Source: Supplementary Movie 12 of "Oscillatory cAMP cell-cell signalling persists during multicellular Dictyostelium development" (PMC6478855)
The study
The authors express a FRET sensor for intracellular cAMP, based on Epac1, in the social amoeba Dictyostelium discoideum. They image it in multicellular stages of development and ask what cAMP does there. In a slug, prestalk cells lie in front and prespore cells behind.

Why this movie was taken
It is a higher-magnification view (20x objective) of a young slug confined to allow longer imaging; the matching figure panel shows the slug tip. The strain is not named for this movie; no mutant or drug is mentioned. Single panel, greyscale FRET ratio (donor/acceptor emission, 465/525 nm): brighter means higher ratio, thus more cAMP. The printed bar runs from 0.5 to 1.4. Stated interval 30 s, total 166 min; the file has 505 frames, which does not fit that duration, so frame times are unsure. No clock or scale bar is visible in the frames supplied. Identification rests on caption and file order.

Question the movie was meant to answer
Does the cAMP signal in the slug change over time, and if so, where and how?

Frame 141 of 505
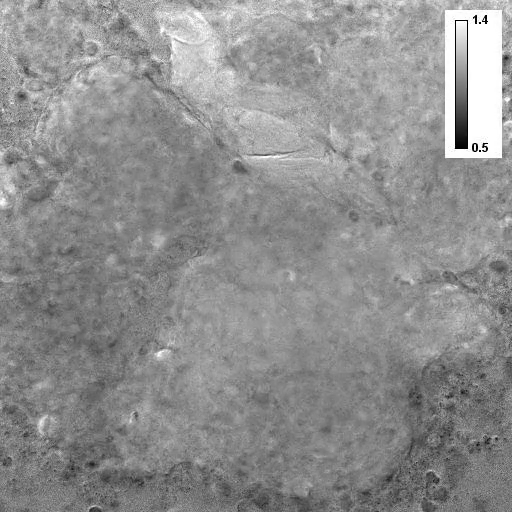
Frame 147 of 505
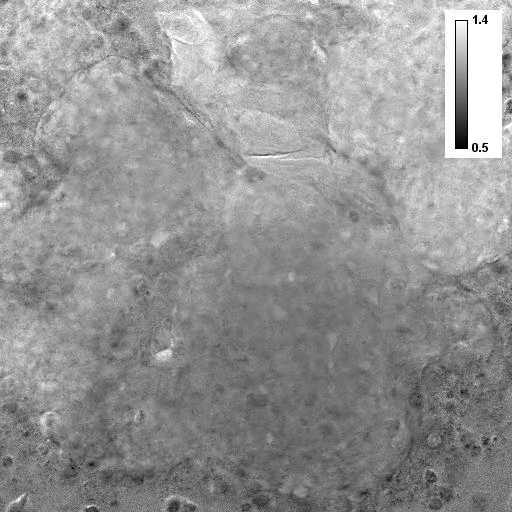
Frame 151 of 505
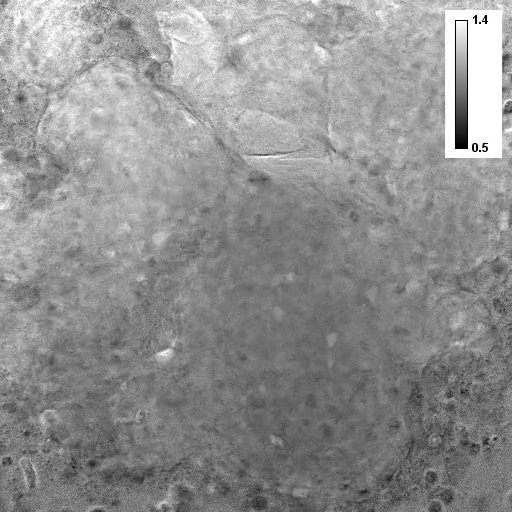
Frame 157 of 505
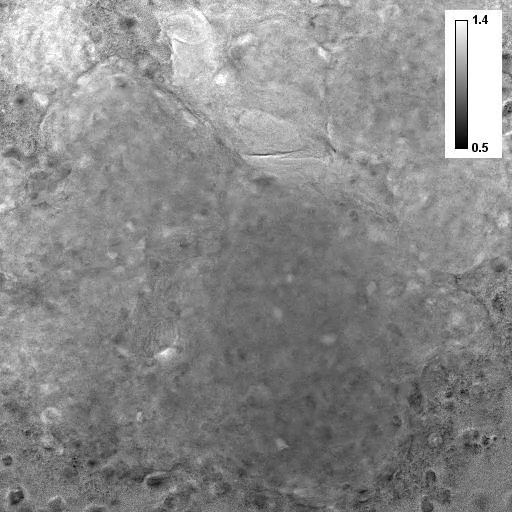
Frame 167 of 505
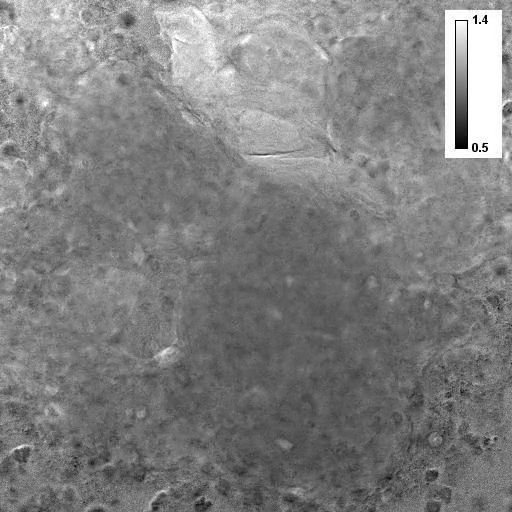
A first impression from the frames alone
Successive central pulses broaden from a narrow travelling band to a long whole-mass plateau. Seen: in the first pulse the lower interior is still low at 130, high at 141 and low again by 147. The second is high at 283, intermediate at 295 and low by 303-311. The third is raised by 391, still raised at 418 and low only by 433. The fourth is raised at 489 and still well above rest at 505. The raised state therefore lasts longer, from under 17 sampled frames to at least 27 (20-30 s each). Inference: adaptation or cAMP clearance may slow, cells may synchronise, or the tissue may be moving toward the steadier cAMP reported for slugs with another sensor.

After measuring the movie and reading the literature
Later signal pulses last longer in re-forming tissue
In one recording of re-forming slime-mould slug tissue, the second and third pulses of the signal cAMP last longer than the first, but the lengthening does not grow steadily from pulse to pulse, and its cause was not tested.

The tests that would decide the cause cannot be run here: there is no phosphodiesterase measurement or inhibition, no cAMP-insensitive sensor and no second regenerating slug. The count is one mass with three complete pulses.

The specimen is not the captioned young slug. The file for Supplementary Movie 12 is the same recording as Movie 15, shown in Fig. 9: a slug mechanically mixed and left to regenerate. At 30 s per frame it lasts 252 min, which fits Fig. 9c.

The central mass fires at frames 142, 284, 394 and 497, 71, 55 and 52 min apart. The source's Fig. 10 gives periods of about 2-16 min for other stages.

The steady broadening the reader reported did not survive. The order first, second, third holds in 62 of 70 small blocks with a long baseline window but 17 of 70 with a short one, and trough subtraction makes the second and third equal. In the four neighbouring regions the third is longer than the second in a minority of blocks in three of four. The fourth pulse shows no plateau: it is falling when the film ends, faster than the third in 58 of 70 blocks.

What survives is narrower. The second pulse is longer than the first in 64-67 of 70 blocks whichever window is used, 7.5-10 min against 5, and medians lengthen in all four neighbouring regions too, partly because two of them fire doublets. Because the blocks are small, wave travel does not produce this. Nor do the pulses become stationary: all four still cross the mass, later ones faster. The third pulse's slow shoulder ends at the edge of the mass and coincides with no focus step, so I take it as real.

The cause is inferred. Uneven change between pulses and regions fits competing centres with overlapping input, as the authors describe for this recording. Against that, my lag test found no stable coupling, and the fall slows from first to third pulse, half-times 6, 9 and 22 frames, as slower clearance would predict. I cannot separate these. Loss of oscillation, as reported for slugs (PMC6345914), is disfavoured: rises do not shrink.

A confined slug in Movie 11 shows no broadening over 28 pulses at one point. In aggregation the mean pulse profile is reported constant (PMC10027319). Fig. 9c already plots these pulses without comment on width. The remaining result is small; the duplicated movie file is the more useful correction.

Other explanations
(a) Slower cAMP clearance or adaptation, about 0.3: FOR, fall half-time 6, 9, 22 and fall rate 0.137, 0.092, 0.075. AGAINST, P4 begins to fall faster than P3 in 58/70 blocks; with a short window P3 falls as fast as P1 (6 frames). Untested directly.
(b) Unresolved overlapping second pulses, about 0.15: FOR, neighbours fire doublets; a dip follows P3 in 83% of blocks. AGAINST, the rebound is only about 1.3 grey levels.
(c) Better cell synchrony alone, under 0.05: arrival spread falls, but widening is within 24 px blocks, where synchrony should narrow the pulse.
(d) Drift to steady cAMP, under 0.05: rises of about 36, 34, 40, 44 levels do not shrink and intervals shorten.
(e) Optics or probe (bleed, focus, bleaching, saturation), about 0.1: sharp edge of the P3 shoulder and no step argue against; bleed may add to the P2 pre-shoulder; no control sensor. Bleaching cannot be checked from ratio frames.

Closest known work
Nearest: PMC6478855 (source, opened): same recording and trace; left as new are only the widths. PMC10027319 (opened in passages): in aggregation the mean single-cell cAMP pulse profile stays constant from wave to wave; same question of pulse duration, opposite result, different stage. PMC6345914 (opened in passages): cAMP oscillations weaken and vanish at slug formation; no regeneration; here amplitude is kept. PMC6408547 (abstract only): spontaneous centres, modelled; not width.

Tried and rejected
Progressive broadening: rejected as a robust claim (17 to 62 of 70 blocks by window). My earlier claims that the change is confined to the central mass and that neighbours pulse several times as often: withdrawn; the four neighbours also lengthen from P1 to P2, and counts of peaks are UL 9, UR 6, R 5, L 3 against 4 in the centre. Claim that P2 falls almost as fast as P1: withdrawn (9 v 6 frames). Neighbour lag correlation: inconsistent. Second hump after every pulse: 31-83% of blocks, small. Movie 11 colour calibration failed, so green channel used for timing only. Movie 13 trace: peaks near noise, not used. Duplicate frames: none.

